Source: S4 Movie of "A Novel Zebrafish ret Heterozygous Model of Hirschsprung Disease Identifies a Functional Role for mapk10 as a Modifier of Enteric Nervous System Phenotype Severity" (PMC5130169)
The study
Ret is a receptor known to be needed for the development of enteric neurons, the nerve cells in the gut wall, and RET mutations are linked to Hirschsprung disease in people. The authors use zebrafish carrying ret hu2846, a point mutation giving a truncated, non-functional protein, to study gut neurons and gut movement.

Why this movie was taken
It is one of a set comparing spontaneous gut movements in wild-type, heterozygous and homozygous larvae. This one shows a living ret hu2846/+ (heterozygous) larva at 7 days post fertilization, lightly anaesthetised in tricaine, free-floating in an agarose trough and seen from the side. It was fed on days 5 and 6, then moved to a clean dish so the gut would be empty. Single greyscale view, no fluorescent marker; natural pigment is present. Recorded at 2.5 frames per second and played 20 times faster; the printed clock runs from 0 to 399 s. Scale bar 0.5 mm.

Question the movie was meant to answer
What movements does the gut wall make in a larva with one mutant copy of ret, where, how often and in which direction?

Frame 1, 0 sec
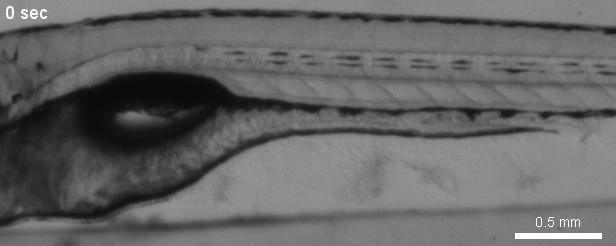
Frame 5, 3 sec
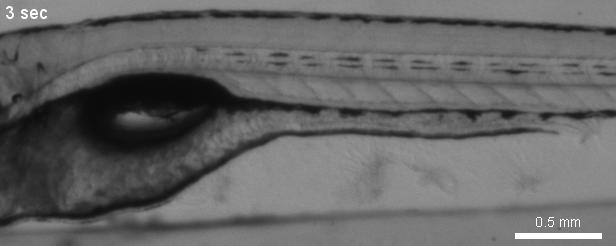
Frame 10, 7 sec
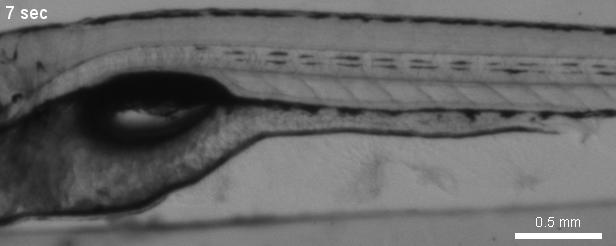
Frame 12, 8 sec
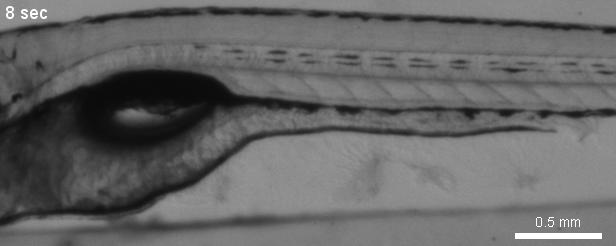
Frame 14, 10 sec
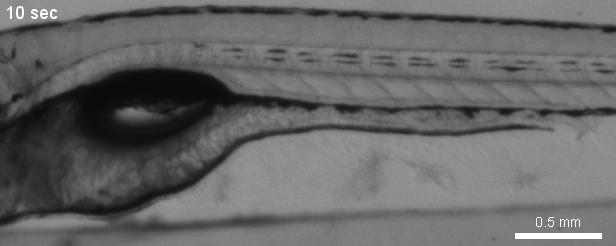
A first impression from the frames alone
Headward wave depth waxes and wanes about every 130 s while the period stays at 16–17 s. Seen in frames and measured in the notes: junction wall excursions are about 13–20 µm until about 70 s, 1–5 µm at 85–135 s, 7–11 µm at 150–185 s, 1–4 µm at 219–270 s, 5–9 µm at 288–322 s and 1–2 µm at the end. The interval hardly changes. The two recoveries centre roughly 130 s apart, or about eight cycles, and the second is slightly smaller. Established: in other guts, waxing and waning contractions can arise when a second rhythm modulates the pacemaker. Inference: here an unseen oscillator or slow neural or endocrine input may set the gain without resetting the timing. Random fluctuation on top of a slow decline from tricaine, handling or an empty lumen could look the same with so few maxima.

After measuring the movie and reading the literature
Gut waves strengthen and fade every two minutes
In this one young zebrafish, squeezing waves running headward through the front gut keep a beat of about 17 seconds while growing deep and shallow in three bouts roughly two minutes apart, a pattern the authors had already marked in their own figure for this fish and for a normal one.

What is missing comes first: with three strong phases in one larva, a regular slow clock cannot be proved. A random-depth model gives p of 0.03 to 0.21 depending on the measure, and wild type gives 0.23-0.29. Longer recordings and neuron-blocking tests could not be run.

What is seen is clear. Contractions start near the bulb-intestine junction and travel headward at about 37 µm/s. Measured against nearby landmarks, junction depth falls from 20-30 µm in the first minute to 4 µm at 120 s, recovers to 17 µm at 180 s, nearly vanishes at 240-260 s, recovers to 10 µm at 300 s and fades again. Texture inside the gut shows the same phases, although by that measure the second recovery is not smaller. Swim-bladder and dorsal landmarks moved far too little to explain it.

The beat hardly changes. Twenty-three troughs fit a 17.0 s period with 1.2 s scatter, and shallow and deep intervals match (17.2 and 16.9 s). Texture agrees on the mean but scatters more when waves are shallow (3.3 s), and period lengthens slightly. In the deepest lull single-site phase slips, so beat-keeping there rests on averaging.

The wild-type larva also has bouts, with lulls near 74, 198 and 330 s, but an extra dip at 241 s and some body movement. The homozygote has weaker modulation and one long lull, though my numbers do not exclude a slow cycle in it.

The source paper has already marked this. Fig 3A, made from these movies, brackets three bouts in this heterozygote, starting about 123 and 130 s apart by eye, bouts about 125 and 132 s apart in wild type, and two long ones in the homozygote. Fig 3C scores headward contractions as cyclic in 11 of 14 wild types, 17 of 30 heterozygotes and 0 of 11 homozygotes. Depth, bout spacing and steadiness of the beat are not reported.

The best explanation is the ordinary bout pattern of the fasting bulb, not an effect special to one lost ret copy. That neurons control the bouts is inferred from homozygotes, not tested. Bulb height rises with depth but lags it, so displaced fluid may be a consequence. Mammalian guts show similar modulation through coupled pacemakers (PMC3989585); unlocked pacemakers predict dropped waves (PMC7494877), absent from the averaged trace but not excluded. What is added is a measurement in one larva, not a new phenomenon.

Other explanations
1. Irregular depth on a decline after mounting, no slow clock (about 40%): supported by p 0.03-0.21 here and 0.23-0.29 in wild type; against it, bracket starts 123-132 s apart in both larvae and the genotype split in Fig 3C, though 'cyclic' need not mean regular.
2. Rolling, drift or focus (<3%): after 80 s swim-bladder-to-dorsal distance changed by 3.4 µm against 16-26 µm for bulb height, and texture agrees. Against my reading: gut-line-to-dorsal distance (r 0.39) and sharpness (r -0.40) correlate weakly with depth.
3. Two unlocked pacemakers beating (about 10-15%): PMC7494877 predicts dropped waves at minima; averaged intervals stay 16-18 s, but single-site phase slips and spectral side peaks prevent exclusion.
4. Bulb filling or muscle tone sets depth (about 25% as contributor): mean bulb height follows depth (detrended r 0.8-0.9) but lags it 4-8 s and mostly reflects the outward bulge between contractions, so displaced fluid may be the consequence.

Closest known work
Nearest: PMC5130169 (source, opened): same movie, bouts bracketed and counted by genotype; left as new is only the measurement that depth varies without detectable interval change. PMC3989585 (opened, passages): mammalian intestine, waxing and waning by phase-amplitude coupling of two pacemakers, possible with nerves blocked; minute rhythms, different animals. PMC7494877 (opened, passages): amplitude modulation with frequency modulation and dropped waves at frequency steps; not seen in our averaged trace. PMC8821699 (opened, passages): zebrafish larval gut calcium imaging, regular weak cycle with or without bolus, strong events about 175 s apart beside a bolus; no bulb depth modulation in passages read. PMC6357389 (opened, passages): zebrafish shank3 motility; no bouts in passages read. PMC3088688 (abstract only, not opened): guinea-pig episodes of 40-60 s with 40-200 s quiet, abolished by blocking neurons.

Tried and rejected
Trunk-registered bulb baseline replaced by wall-to-swim-bladder height because trunk rotation was extrapolated. Bulb filling as cause weakened by lag and envelope test. Wild-type silhouette tracking was contaminated by bending, so direction-filtered texture was used. Hilbert phase at low amplitude slips differently at different sites and was not trusted, which also leaves phase-keeping in the deepest lull unproven. Could not be run: recordings over 400 s, more larvae, no-tricaine or neuron-blocked controls, calcium imaging.

